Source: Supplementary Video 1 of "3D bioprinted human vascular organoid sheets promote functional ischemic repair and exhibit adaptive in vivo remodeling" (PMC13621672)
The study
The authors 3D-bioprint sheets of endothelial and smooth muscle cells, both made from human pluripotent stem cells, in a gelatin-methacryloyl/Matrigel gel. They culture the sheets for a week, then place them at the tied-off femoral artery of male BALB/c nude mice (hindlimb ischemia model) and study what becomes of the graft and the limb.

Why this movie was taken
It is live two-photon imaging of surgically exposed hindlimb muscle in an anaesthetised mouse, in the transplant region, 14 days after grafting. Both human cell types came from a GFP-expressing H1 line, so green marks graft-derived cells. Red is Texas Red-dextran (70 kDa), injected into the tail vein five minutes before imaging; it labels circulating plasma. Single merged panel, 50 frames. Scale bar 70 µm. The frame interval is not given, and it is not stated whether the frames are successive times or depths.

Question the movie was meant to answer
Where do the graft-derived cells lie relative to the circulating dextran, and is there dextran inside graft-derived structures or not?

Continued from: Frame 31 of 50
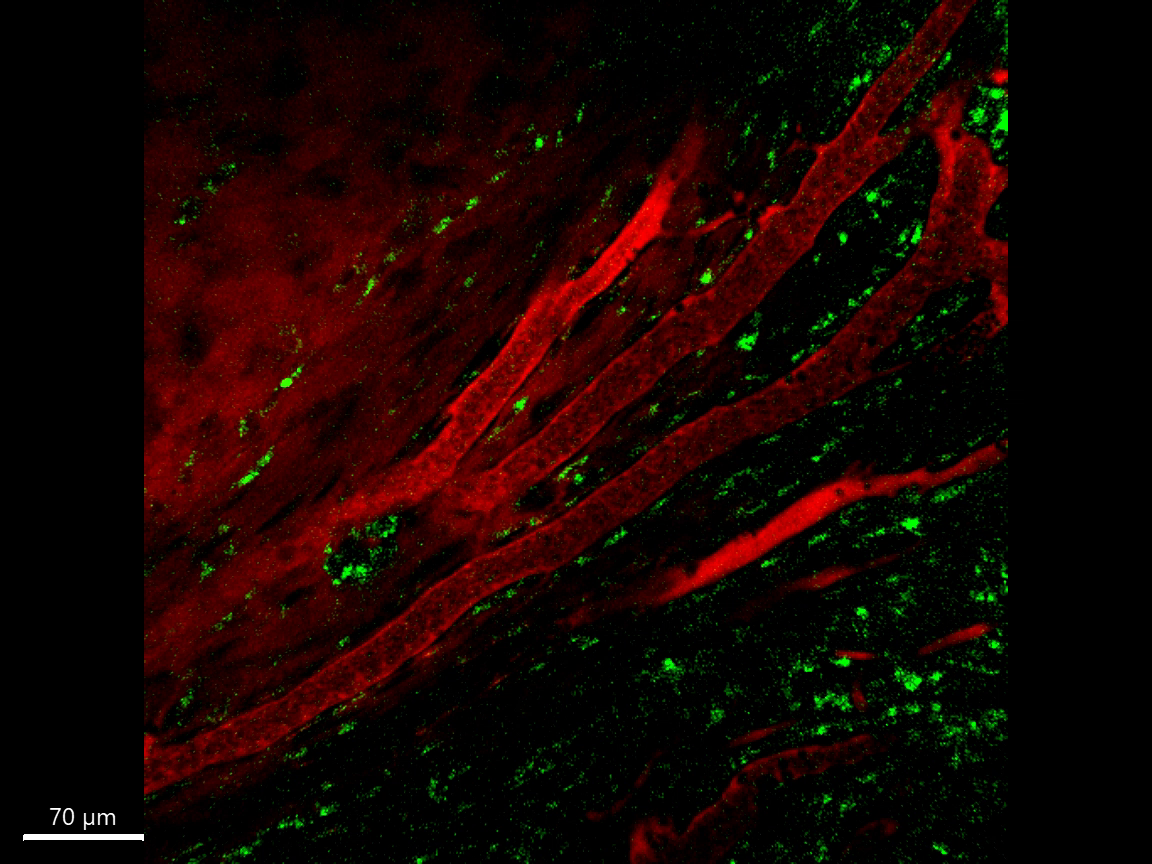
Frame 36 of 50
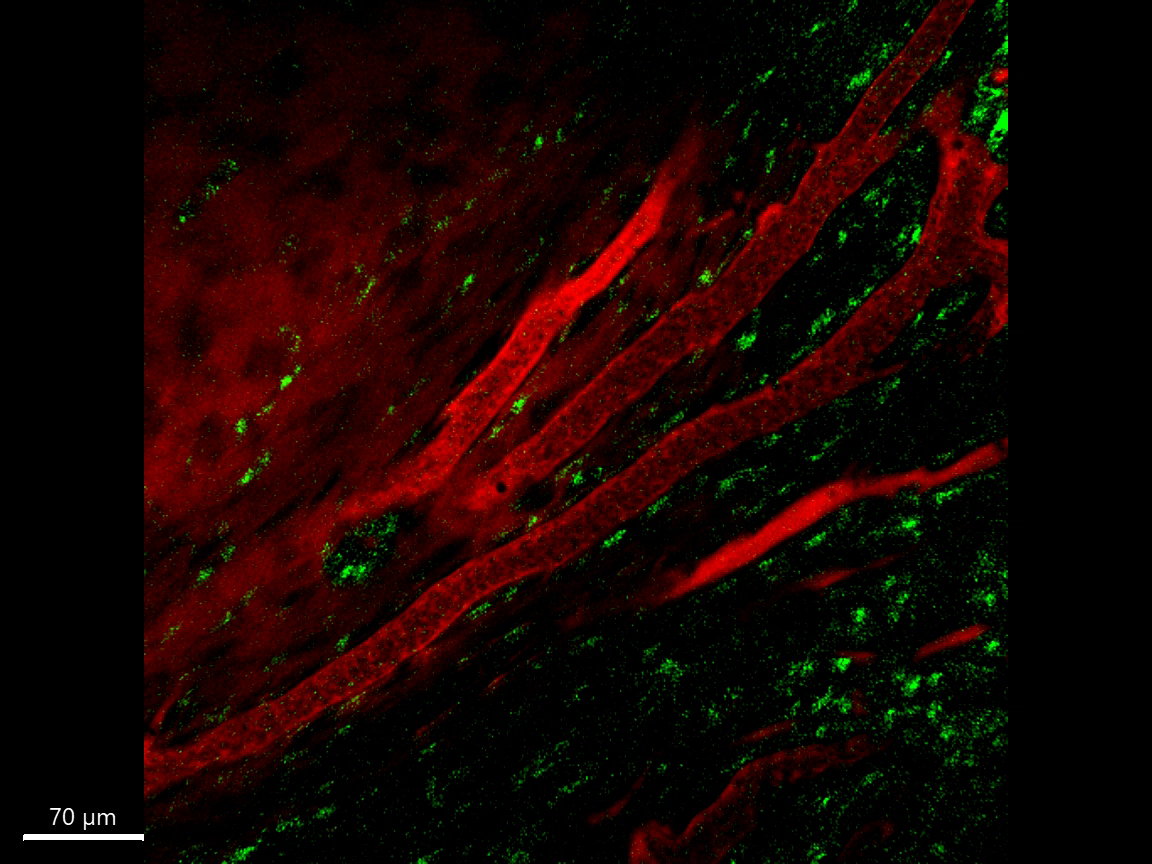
Smooth, cell-poor plasma has now filled the narrow part of the vessel beside the diffuse dextran and begins to enter its wider part. The front has advanced by roughly 10 µm per frame or slightly more, the narrow part is about 1.5 times brighter than before the change, and red-cell mottling survives mainly in the wide part. Neighbouring vessels stay mottled and do not brighten in step, so the change belongs to the blood supplied to this one vessel.

A dextran-excluding body, about 7 µm across, sits inside the blunt-looking lower end of the branching vessel's neighbour. It is darker and sharper than the fine mottling. It was already visible, more faintly, over the last two frames and has moved about 10 µm toward the blunt end, across a change of plane, so a fixed cell or endothelial nucleus is unlikely. Its size fits a leukocyte. The bodies on the walls of this vessel and the branching vessel also creep on, several times more slowly.

The capillary thread is again an isolated segment, the spur on the branching vessel is back, and the wall bodies in the plasma-rich segment fade, all as expected from depth switching. Graft cells keep their places outside the filled lumens. The GFP-rich ring stays largely dextran-free, so nothing new supports plasma entering a graft-built vessel.

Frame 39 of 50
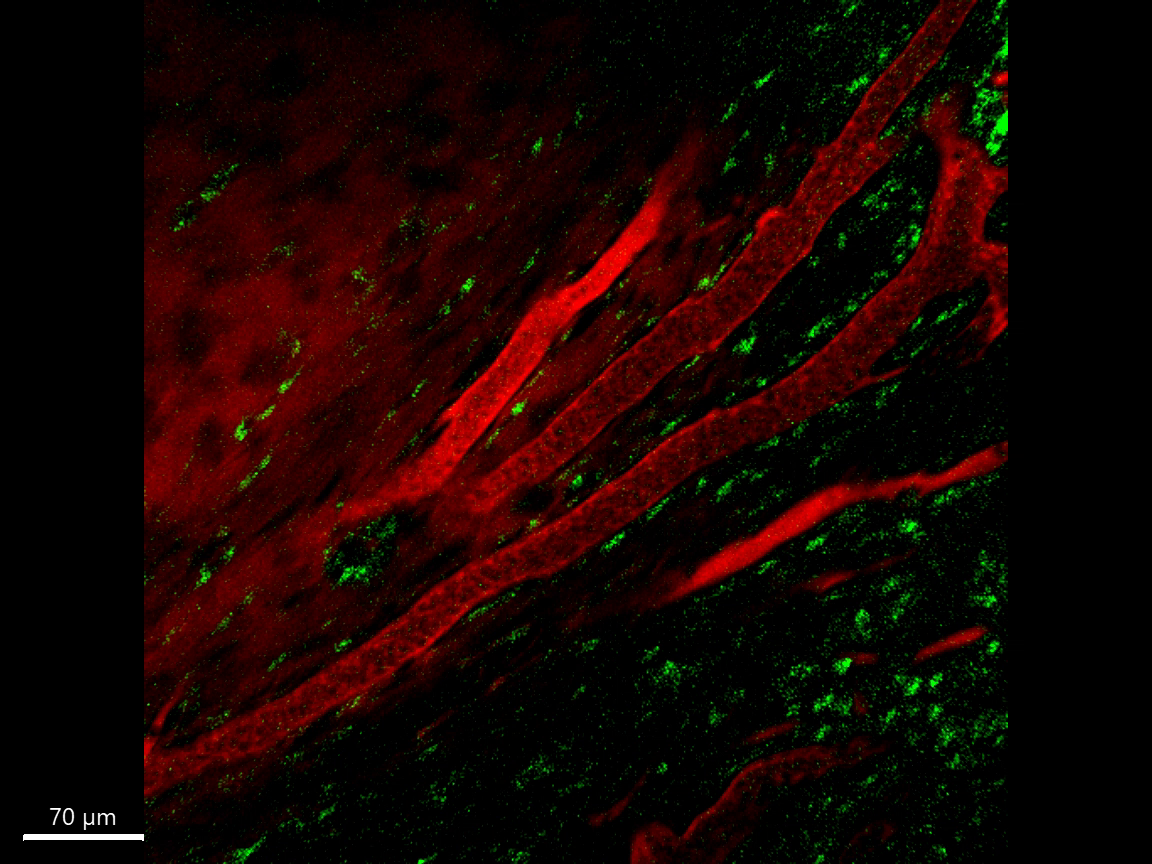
The dextran-excluding body in the branching vessel's neighbour behaves like a leukocyte carried slowly with the blood. It shifted about 11 µm further toward the vessel's blunt lower end, faintly visible at the step between, and is gone now, while the GFP cells beside it stayed in place, so tissue motion does not explain the shift. It moved several times faster than the wall-hugging bodies and lay inside the lumen rather than at its visible edge, so it may have rolled on wall above or below the plane or travelled free. Red cells pass as mottling that rearranges every frame, whereas this body could be followed. The unknown frame interval prevents a speed estimate, and its loss could mean it moved on or left the imaged plane.

A pair of bodies in the branching vessel, below its junction, reappeared a few micrometres further along when the plane allowed, as creeping leukocytes would.

In the vessel beside the diffuse dextran, the wide part now brightens and its mottling thins, so the cell-poor plasma is spreading on toward the GFP-rich ring.

Graft cells remain outside the filled lumens, and the ring still mostly excludes dextran apart from its small spot.

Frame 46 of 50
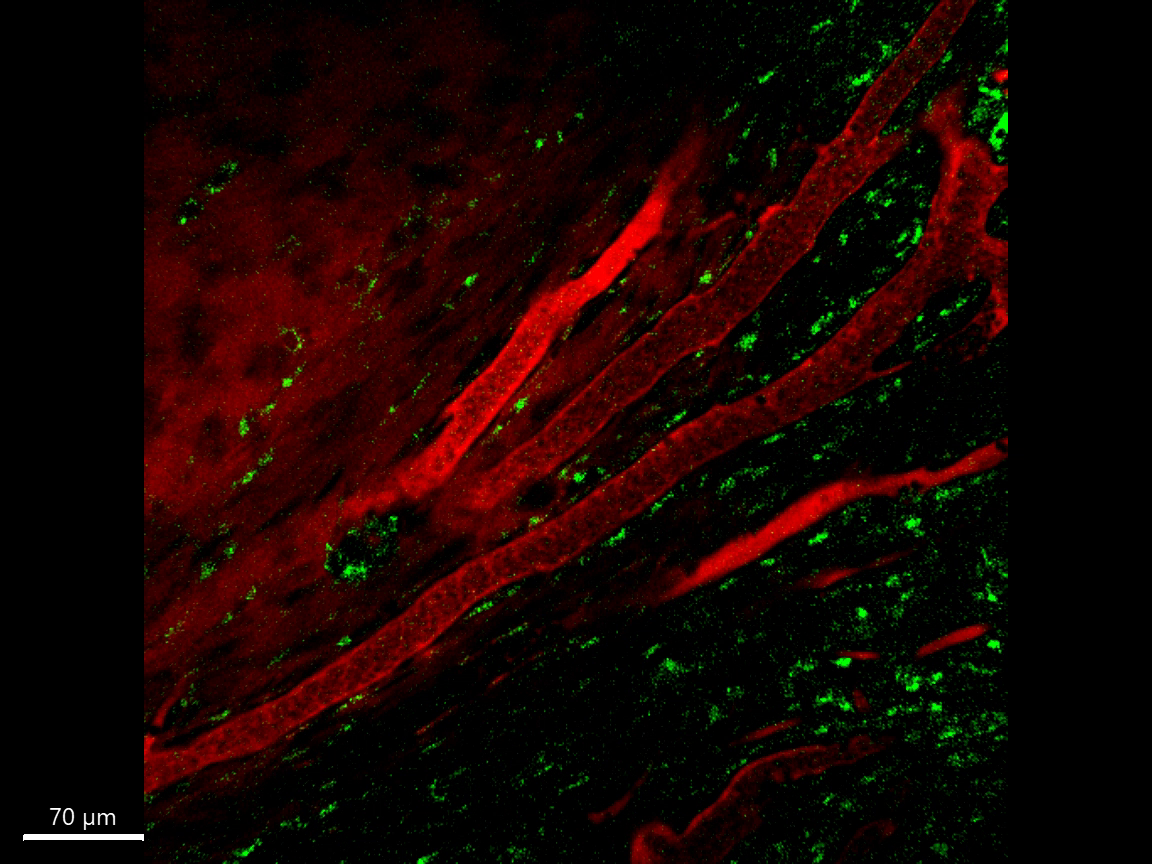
Leukocyte-like bodies keep moving along the vessel walls. In the branching vessel, below the junction, the leading disc about 7 µm across slides another 6–7 µm over this interval and is again sharp now that the plane has returned; its disappearances in between follow the plane. GFP cells beside it kept their places, so tissue motion cannot mimic the path. Another dextran-free body runs some 19 µm along the edge of the vessel beside the diffuse dextran, close to the GFP-rich ring, early in the interval, several times faster than the creeping disc. Such different speeds could separate firmly adhering, crawling cells from rolling ones, though neither is identified by a marker.

That same vessel stays smooth and bright in its narrow part in both planes, and its wide part remains brighter than before, so the shift to cell-poor blood persists rather than passing as a brief plug.

The filled vessels keep their calibre, and the dextran-poor tissue between them does not visibly fill. GFP sharpens around the ring while its small dextran spot persists, so a little tracer lies within its outline, without a filled lumen or a visible connection to a perfused vessel.

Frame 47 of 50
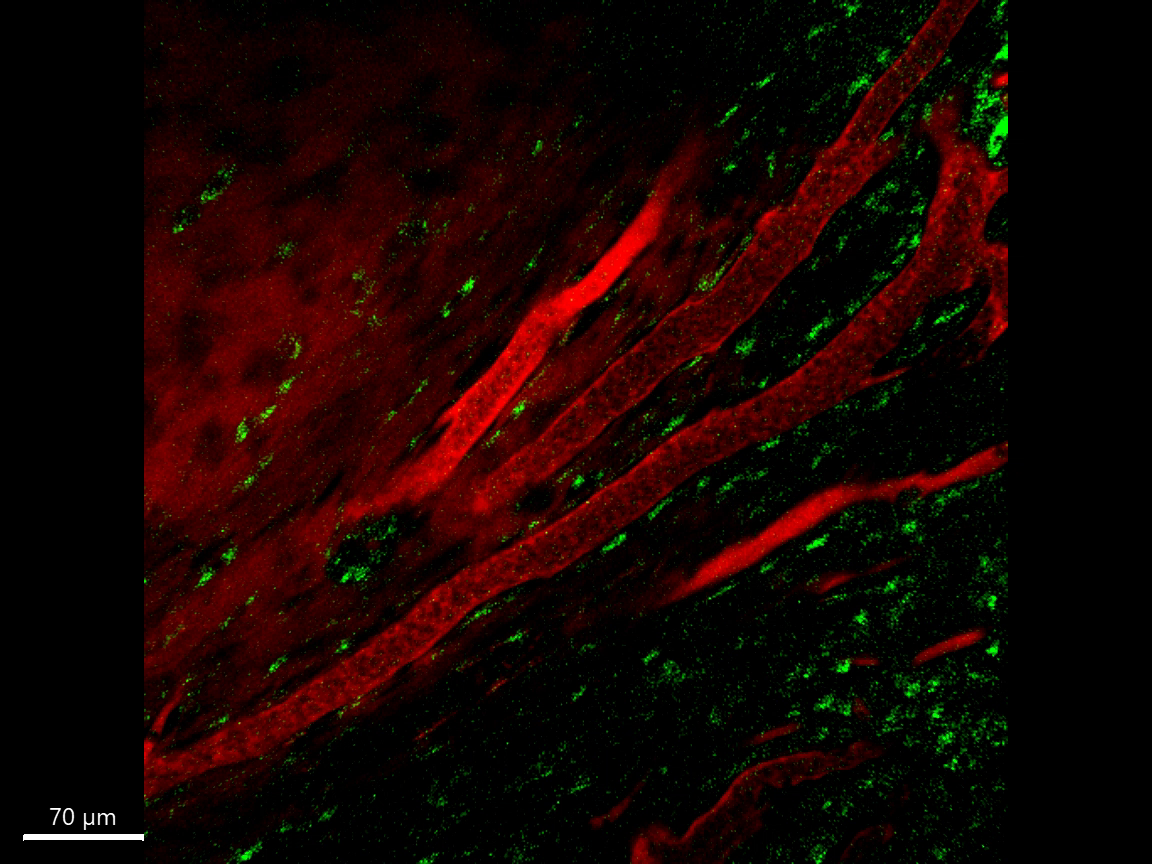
The graft and circulation show no new behaviour in this step; the muscle has shifted back to its other plane. The dextran-free bodies in the branching vessel and plasma-rich segment fade together, and so does the capillary segment beside the branching vessel's neighbour. Such simultaneous losses fit a change of depth better than cells detaching or a capillary closing. The narrow part of the vessel beside the diffuse dextran, by contrast, stays smooth and bright, so its loss of mottling is not a depth effect.

The shift gives a fuller view of one graft cell or small group on the neighbour's outer border. What was mainly a compact GFP spot is now a streak some 20–40 µm long, parallel to the wall. That elongated, wall-hugging form suits a mural-like cell, though graft endothelium in a thin, unperfused tube could look similar. GFP meets faint dextran there, but diffuse tracer surrounds it, so the overlap does not show filling.

The dextran spot in the GFP-rich ring dims but stays above the dark centre, so it changes with depth and gives no evidence of gradual filling.

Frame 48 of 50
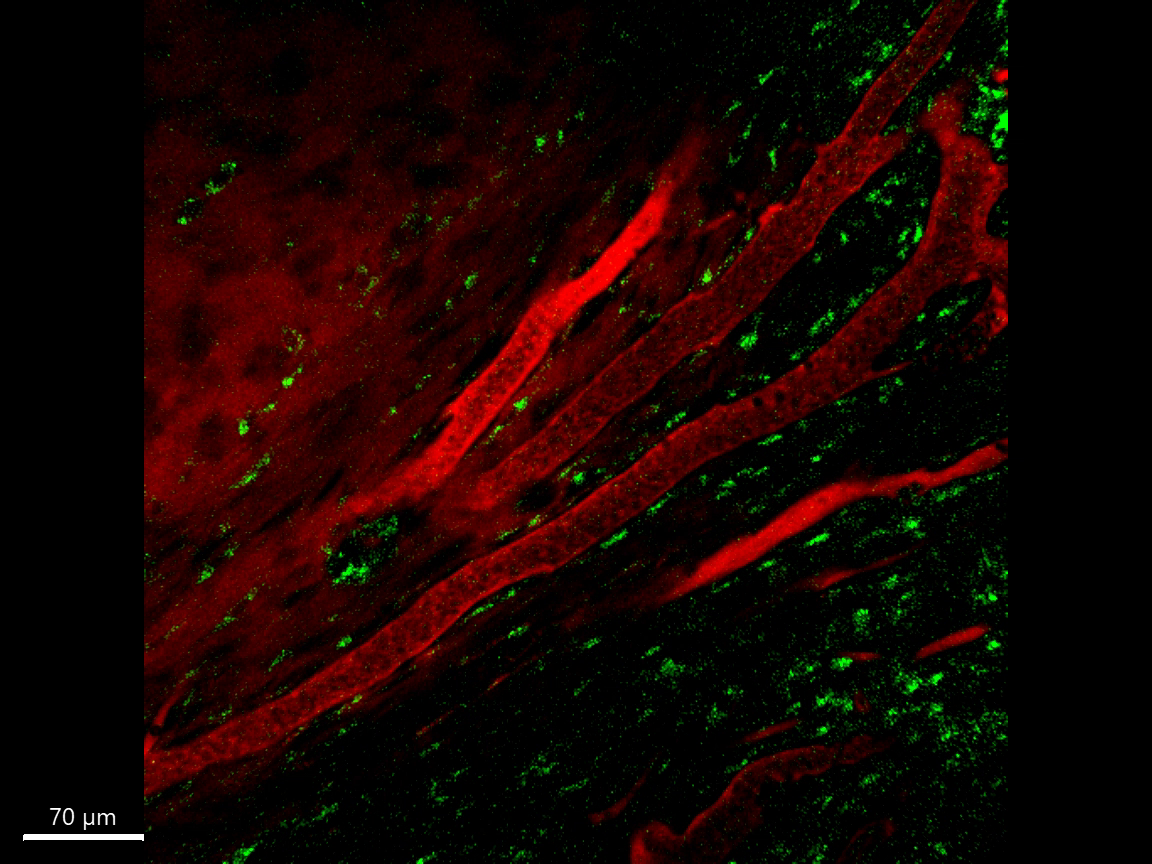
The branching vessel again carries a loose group of blood-cell-sized bodies as the muscle returns to its other plane. Two sharp, dextran-free discs, each about 6 µm across, lie roughly 13 µm apart inside its lumen, with fainter ones nearby. Flattened endothelial nuclei usually look elongated along the flow and would stay put; the leading disc lies about 2 µm further from the junction than when this plane last showed, continuing the slow creep seen before. These are therefore probably leukocytes moving along the wall just above or below this plane, although only a marker could identify them. Round bodies also return in the plasma-rich segment, as does the capillary segment beside the branching vessel's neighbour, so their reappearance is due to depth rather than to cells arriving or a capillary reopening.

The graft cell on the neighbour's border is once more a compact GFP spot with a faint trail along the wall, consistent with one elongated cell cut at different depths. The tissue between the two vessels stays dextran-poor, and the GFP-rich ring shows no clear filling.

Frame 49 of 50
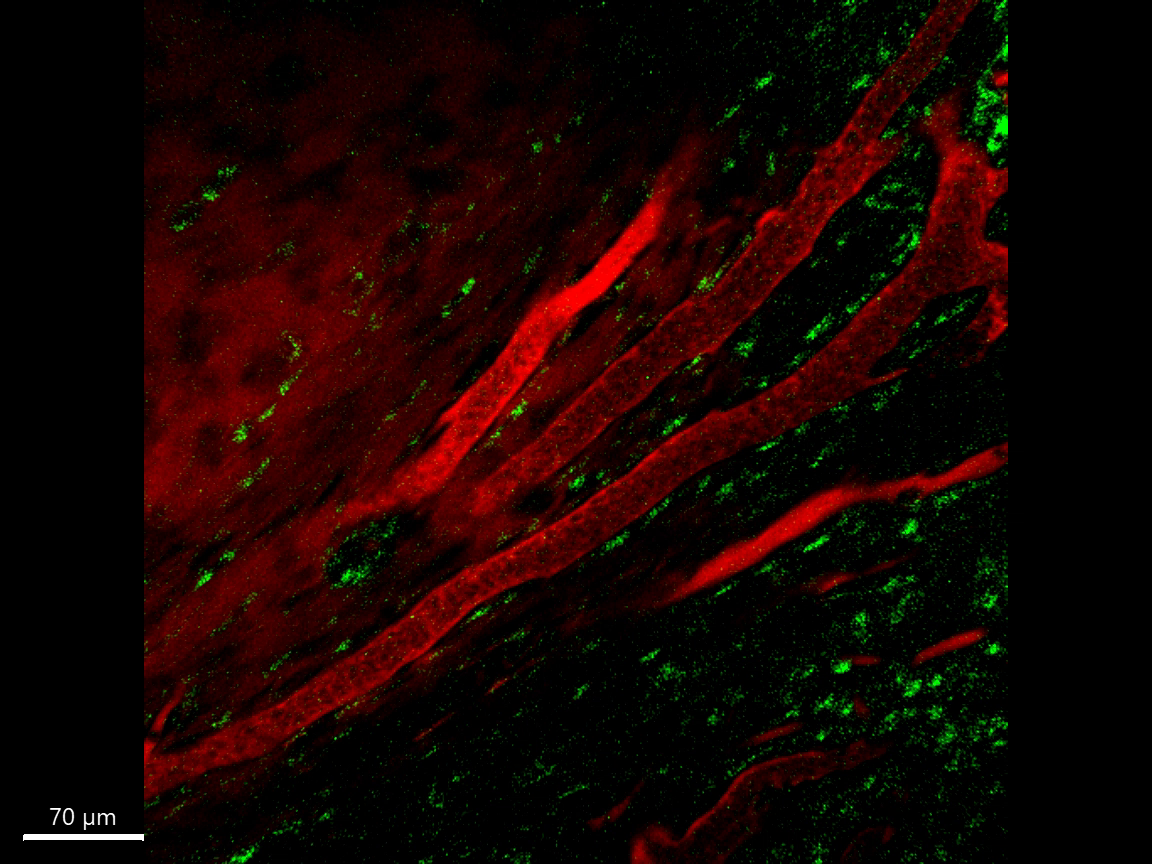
The graft and circulation do nothing new over this step; the muscle has moved back to its other plane. Both dextran-free discs in the branching vessel vanish at once, along with most round bodies in the plasma-rich segment, while the capillary segment beside the neighbour fades. That fits a depth change, so the discs' loss says nothing about whether those probable leukocytes were attached. The fine mottling in the larger lumens rearranges again, consistent with flowing red cells.

Graft cells in the dextran-poor tissue between the two vessels, which were compact patches, now appear as elongated GFP outlines with dim centres, roughly 25–30 µm long. The one beside the branching vessel resembles the outline I noted at frame 21, so it is probably a real, depth-specific form. Cytoplasm around a nucleus or a tiny empty tube would both fit, but none visibly contains dextran. The GFP-rich ring also stays largely unfilled, so graft cells still lie beside the perfused lumens, with no graft-lined vessel shown carrying plasma.

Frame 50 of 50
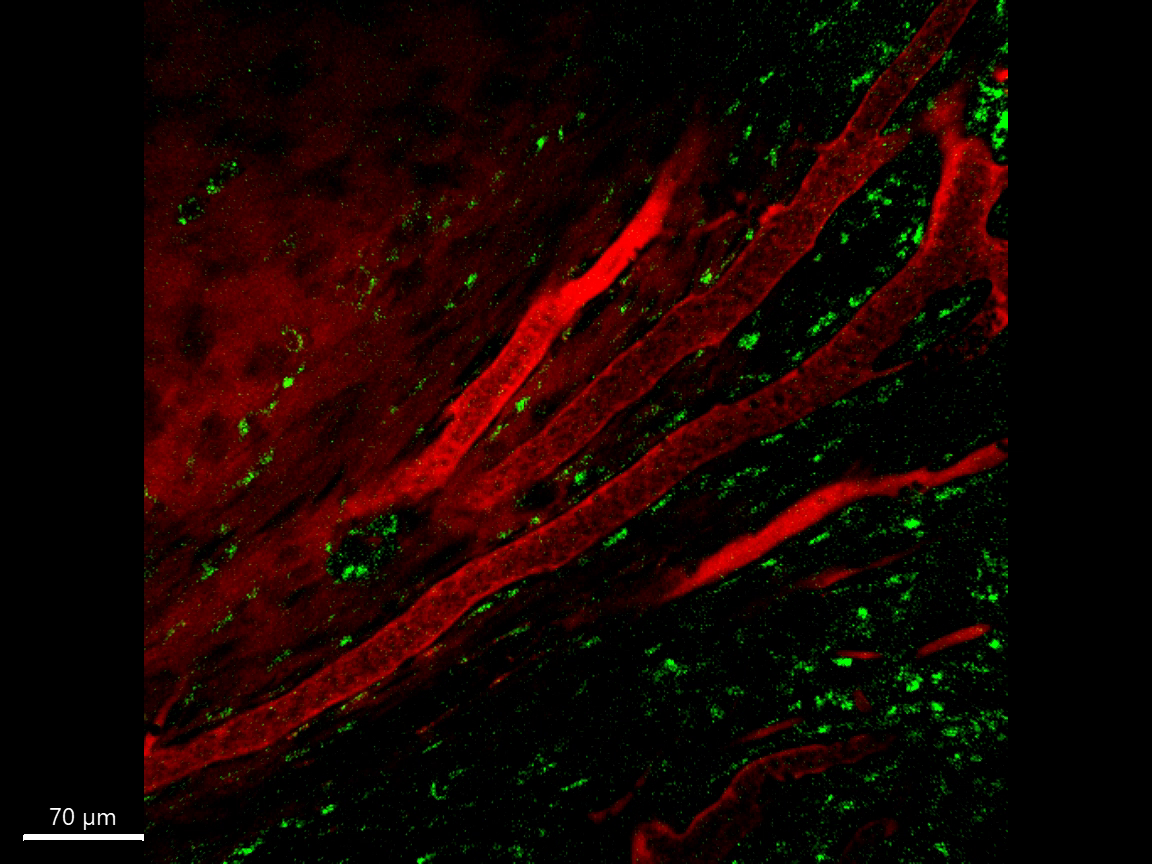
The graft ends the movie as it began, with human cells beside blood-filled lumens and no graft-lined vessel shown to carry plasma. The circulation does not: the narrow part of the vessel beside the diffuse dextran, mottled with blood cells at the start, is now smooth and nearly twice as bright, so it probably carries plasma with few red cells. The muscle has returned to its other plane. Dextran-free discs about 6 µm across reappear in the branching vessel, two of them some 13–15 µm apart. They continue the tracks of the pair at frame 48, the leading one a further 3 µm along, as slowly moving leukocytes would; across the movie that body has crept about 50 µm.

Small notches also indent the edges of the brightly filled, plasma-rich vessels. One, at a narrow stretch, keeps its place in both planes, which favours a fixed body such as an adherent cell, endothelial nucleus or pericyte.

GFP outlines between the two large vessels condense again into compact patches, consistent with the same cells cut at another depth. The GFP-rich ring holds only its small dextran spot in a mostly dark centre. Perivascular engraftment is therefore visible; connection to host blood is not, though one narrow depth range cannot exclude it elsewhere.

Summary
Perfused vessels carry plasma through ischaemic muscle while grafted human cells persist around them. From frame 1, dextran fills long vessels, and finely varying mottling within them fits flowing red cells. Diffuse dextran on one side suggests earlier leakage, although out-of-focus signal may contribute; the tissue between the two large vessels stays nearly tracer-free, so a 70 kDa barrier appears to hold there. GFP-positive cells lie in interrupted patches, many aligned with vessels, as mural-like cells or unperfused endothelium could.

Vessel calibre, graft-cell positions (within about 1 µm) and diffuse dextran do not measurably change from frame 1 to 50. Two things in the blood do. Round, leukocyte-sized bodies creep along the walls throughout, at about 0.6 to 1.4 µm per frame for the longest-followed ones; one in the branching vessel covers some 50 µm and one in its neighbour some 40 µm. From about frame 27, smooth, bright, apparently cell-poor plasma enters the vessel beside the diffuse dextran at its narrow end and advances roughly 10 µm per frame, filling the narrow part by about frame 34; it persists to the end. Faster bodies also pass, one moving about 20 µm at frames 34–38. Many other changes come from switching between two nearby planes (compare 21 and 47 with 31 and 50), not from growth, migration or pruning. Elapsed times are unknown because the frame interval is not given.

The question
Graft-derived cells lie mainly outside the dextran-filled lumens, in the interstitium and along vessel borders (frames 1, 21, 31, 47 and 50). No continuous GFP-positive wall encloses circulating dextran. The GFP-rich ring stays mostly dextran-poor, but a spot about 7 µm across lies inside it in every frame; it could be a capillary cut across, leaked tracer or neighbouring-depth signal, and is never seen to join a perfused vessel. The densest GFP mass abuts a dextran-filled profile that leaves the field, so enclosure there is undecided. In the paper's day-28 movie, by contrast, GFP flanks a dextran-filled column on both sides, an arrangement not seen here. The movie answers partly: it supports perivascular position, but shows no clear perfusion of graft-derived structures. It cannot exclude perfusion elsewhere or through weakly GFP-expressing endothelium, tell endothelial from smooth muscle cells, or prove that hollow-looking profiles are vessels. Without an ungrafted control, some weak green signal could be autofluorescence.

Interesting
Probable leukocytes: several bodies creep the same way along the vessel walls while GFP cells stay put, which fits rolling or crawling on inflamed endothelium; exercised mouse muscle shows many rolling and adherent leukocytes, mostly neutrophils (PMC4010495). Confidence is high for slow movement, moderate for identity. Timed single-plane imaging with labelled Ly6G and CD45 would test it.

Changing blood composition: the narrow part of the vessel beside the diffuse dextran brightens from frame 27 to nearly twice its starting level and loses over half its relative mottling, in both planes, while the other vessels show no such rise. Red cells may have become sparse because an upstream branch diverted them; in microchannel networks, red cells at a diverging branch generally enter the faster daughter (PMC7571285). A late rise in its dextran is an alternative, and near-saturation may hide some cells at the end. Confidence is high for the change, moderate for the cause. Line scans with labelled red cells would measure flux and haematocrit.

Uneven barrier: diffuse dextran borders one vessel group but not the tissue between the large vessels. Local ischaemic injury or immature endothelium could cause this; whether graft cells matter is a guess. Confidence is moderate for the pattern, low for the cause. Imaging from injection onward, with z-stacks, several dextran sizes and graft-free limbs, would test it.

